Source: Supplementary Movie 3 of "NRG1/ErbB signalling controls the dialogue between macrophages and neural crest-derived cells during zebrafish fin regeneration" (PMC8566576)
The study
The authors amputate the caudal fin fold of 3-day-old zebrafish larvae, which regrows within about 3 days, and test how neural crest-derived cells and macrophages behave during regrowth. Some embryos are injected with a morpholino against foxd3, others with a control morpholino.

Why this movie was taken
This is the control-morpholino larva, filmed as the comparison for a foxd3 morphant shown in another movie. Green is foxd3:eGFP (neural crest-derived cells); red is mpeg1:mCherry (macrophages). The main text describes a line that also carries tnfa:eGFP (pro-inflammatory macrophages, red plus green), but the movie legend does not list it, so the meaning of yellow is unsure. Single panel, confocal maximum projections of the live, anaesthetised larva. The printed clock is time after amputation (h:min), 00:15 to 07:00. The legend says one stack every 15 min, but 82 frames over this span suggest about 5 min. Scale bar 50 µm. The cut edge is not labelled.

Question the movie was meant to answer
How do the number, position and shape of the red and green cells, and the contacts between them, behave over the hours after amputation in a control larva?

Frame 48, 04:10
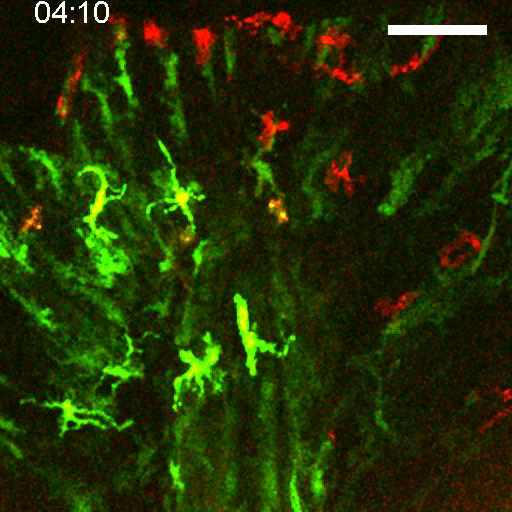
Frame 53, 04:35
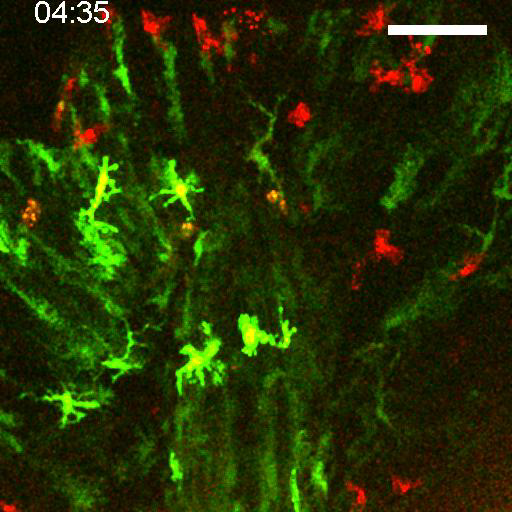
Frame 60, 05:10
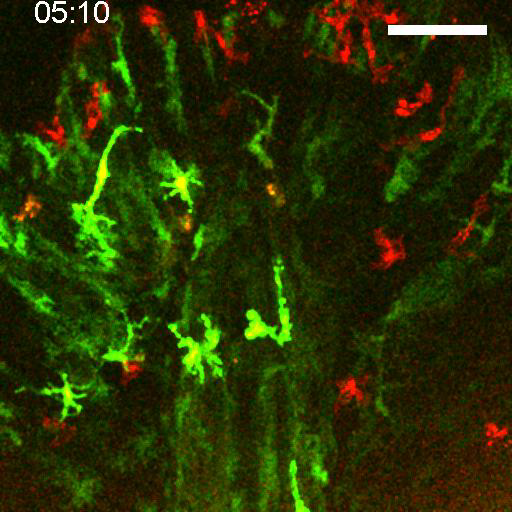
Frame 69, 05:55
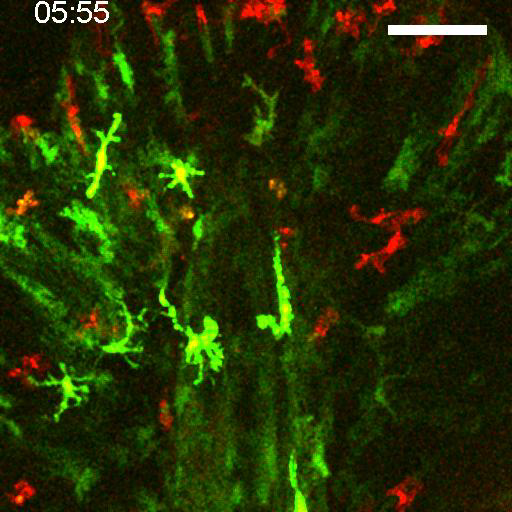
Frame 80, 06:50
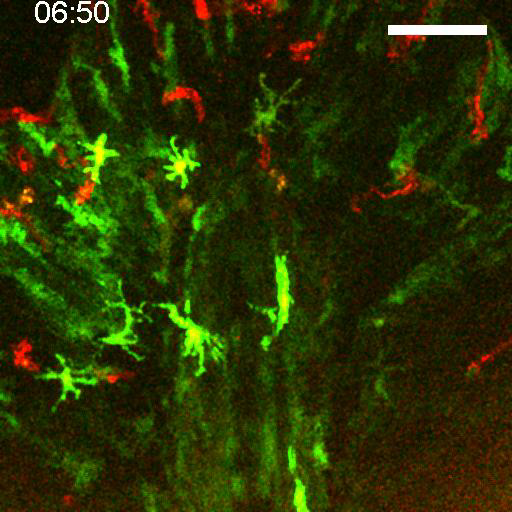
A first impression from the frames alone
The bow-shaped cell briefly appears to bridge to a slender marginal eGFP cell, then withdraws. Seen: the bow-shaped cell's distal arm lengthens from 05:00, bends at 05:10-05:15 and by 05:25 runs as a thin extension up to, or very near, the inner end of a slender distal eGFP cell. The thin tip is lost over the next 10-25 minutes, the thick part advances and the cell later shortens. The notes considered the macrophage alongside but not this eGFP-to-eGFP meeting. Established: migrating neural crest cells can retract after touching each other (contact inhibition of locomotion). Inference: withdrawal may follow contact between two neural crest-derived cells, with the macrophage incidental.

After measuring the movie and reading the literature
Cell arm briefly meets another cell, then shortens
In one healing fish-larva fin, one branched green cell sent an arm that lined up with another green cell for about 15-20 minutes and then pulled back (1 event); three other arms in the same movie pulled back without a measured join to a green cell, so the touch was not shown to be the cause.

Two tests needed for a causal claim cannot be run. The movie is a maximum projection, so touching is unproven; and there is 1 contacted arm, so no rate can be compared.

The event itself is real in projection. A branched, bright foxd3:eGFP cell lengthens towards the cut edge from about frame 56. At frames 60-61 its tip bends away from the slender cell; in the next five-minute step that hook is gone and a thin strand joins the bend to the slender cell. The linking signal rises from 38-62 to 118, then 166-178 in frames 63-65, and falls to 86 and 46 (profiles). It lasts 15-20 minutes. Drift is small and shared.

The proposed meaning, withdrawal because one neural crest-derived cell met another, is not supported. Three other arms in three cells withdrew without a measured join to an eGFP cell. The bow cell's own hook lost about 9 µm with other green 9-17 µm away and macrophages 20-30 µm away. The right-hand star cell's arm went from 28 to 15 µm, with green 7-13 µm away but a macrophage once within 6 µm. The lower star cell's arm went from 34 to 17 µm, never closer than 6.4 µm to its neighbour at the threshold used, though a faint thread cannot be excluded. Only the first is clear of both partners. Two more arms that I first counted failed this check and are dropped.

The body's path is mixed. It advanced 5 µm during the join, stepped back 2.3 µm after parting, and then stayed. It did not travel away, but it did stop, which contact inhibition would also allow. The rear released from a bushy cell at frames 66-67. Extension, advance, rear release and shortening suggest ordinary translocation; that is inference. A macrophage lay against the body at release, not at the tip, so it is neither blamed nor cleared.

The other movies cannot test a repeat. The source paper measures macrophage contacts and mesenchymal division; in the text searched, Figs 2-4 and two supplementary figure pages I found nothing on foxd3-to-foxd3 contacts. Its authors allow that some cells are pigment lineage. Larval xanthophores are already known to touch and withdraw repeatedly (PMC4853480), and crest collisions separate on a similar timescale (PMC5988567).

Verdict: one confirmed apparent meeting, ordinary-looking withdrawal, cause untested. The only new part is the setting.

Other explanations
A. Contact inhibition between the two eGFP cells: about 15%. For: withdrawal 15-20 min after joining; forward motion ceased, with a 2.3 µm step back; most control neural crest collisions in PMC5988567 separate within 15 min. Against: 3 of 3 other arms withdrew without a measured join; the cell did not travel away over the next 75-80 min; 1 event.

B. Projection overlap, no touching: about 30% (a statement about the contact, compatible with the best reading). For: maximum projection; slender cell dimmer and blurred. Against: the arm meets the end of the slender cell and follows its line for 3-4 frames.

C. Macrophage causes withdrawal: about 10%. For: macrophage pixels within 4 px of the body in frames 64-66 (83, 92, 112 px), as arm and rear release, and in frames 77 and 79-80 during late shortening; a macrophage 5.9 µm from the star cell's arm in frame 50. Against: nearest macrophage to approximate positions of the joined tip was 14-32 µm in frames 62-66; none within 4 px in frames 67-69; macrophage also near in frames 57-59 while the arm grew.

D. The slender cell sent and withdrew the process: about 10%. For: brighter at its end in frame 62. Against: from frame 64 the bright part is continuous with the bow cell, and the stump stays there.

E. Drift, focus or bleaching: under 5%.

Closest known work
PMC4853480 (opened, passages read), nearest: larval zebrafish xanthophores extend and retract dynamic filopodia that contact and continually probe each other (48-61.5 hpf, one scan per 10 min). Same: neural crest-derived larval cells, transient contact and retraction. Differs: uninjured skin, pax7:GFP. What is left as new: one apparent example in an amputated fin fold with foxd3:eGFP.

PMC5988567 (opened, passages read): contact inhibition of neural crest in Xenopus culture and sox10:GFP zebrafish embryos; most control collisions separate within 15 min. Same: timescale. Differs: embryonic crest, hundreds of collisions.

PMC3527495 (opened, passages read): fin-fold mesenchymal cells change shape and migrate distally after amputation. Same tissue and wound. Differs: osteopontin:eGFP cells.

Not opened, abstract only: PMC4764569; PMC4552721, PMC3877381, PMC2913244.

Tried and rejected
Dropped from my first draft after re-measuring: the bow cell's left hook (frames 46-51), because other green lay 2-4 µm away, and its right arm (frames 45-55), because the tip stayed at x 121-126 until frame 53 and the nearest green came to 3.9 µm. Also withdrawn: the statement that no macrophage was near the star cell's arm; one was 5.9 µm away in frame 50.

The lower star cell's second approach (frames 62-82) as a long-lasting contact, which would argue against contact-driven withdrawal: a faint thread is seen by eye but no join is measured, so it is not counted. A first version of that measure clipped the contact site and was replaced.

A yellow-area centroid for body position merged with the bushy cell, replaced by a weighted core. Drift as the cause of joining. Movie 4 as a control. A contacted-against-uncontacted rate: not possible with one contacted arm.

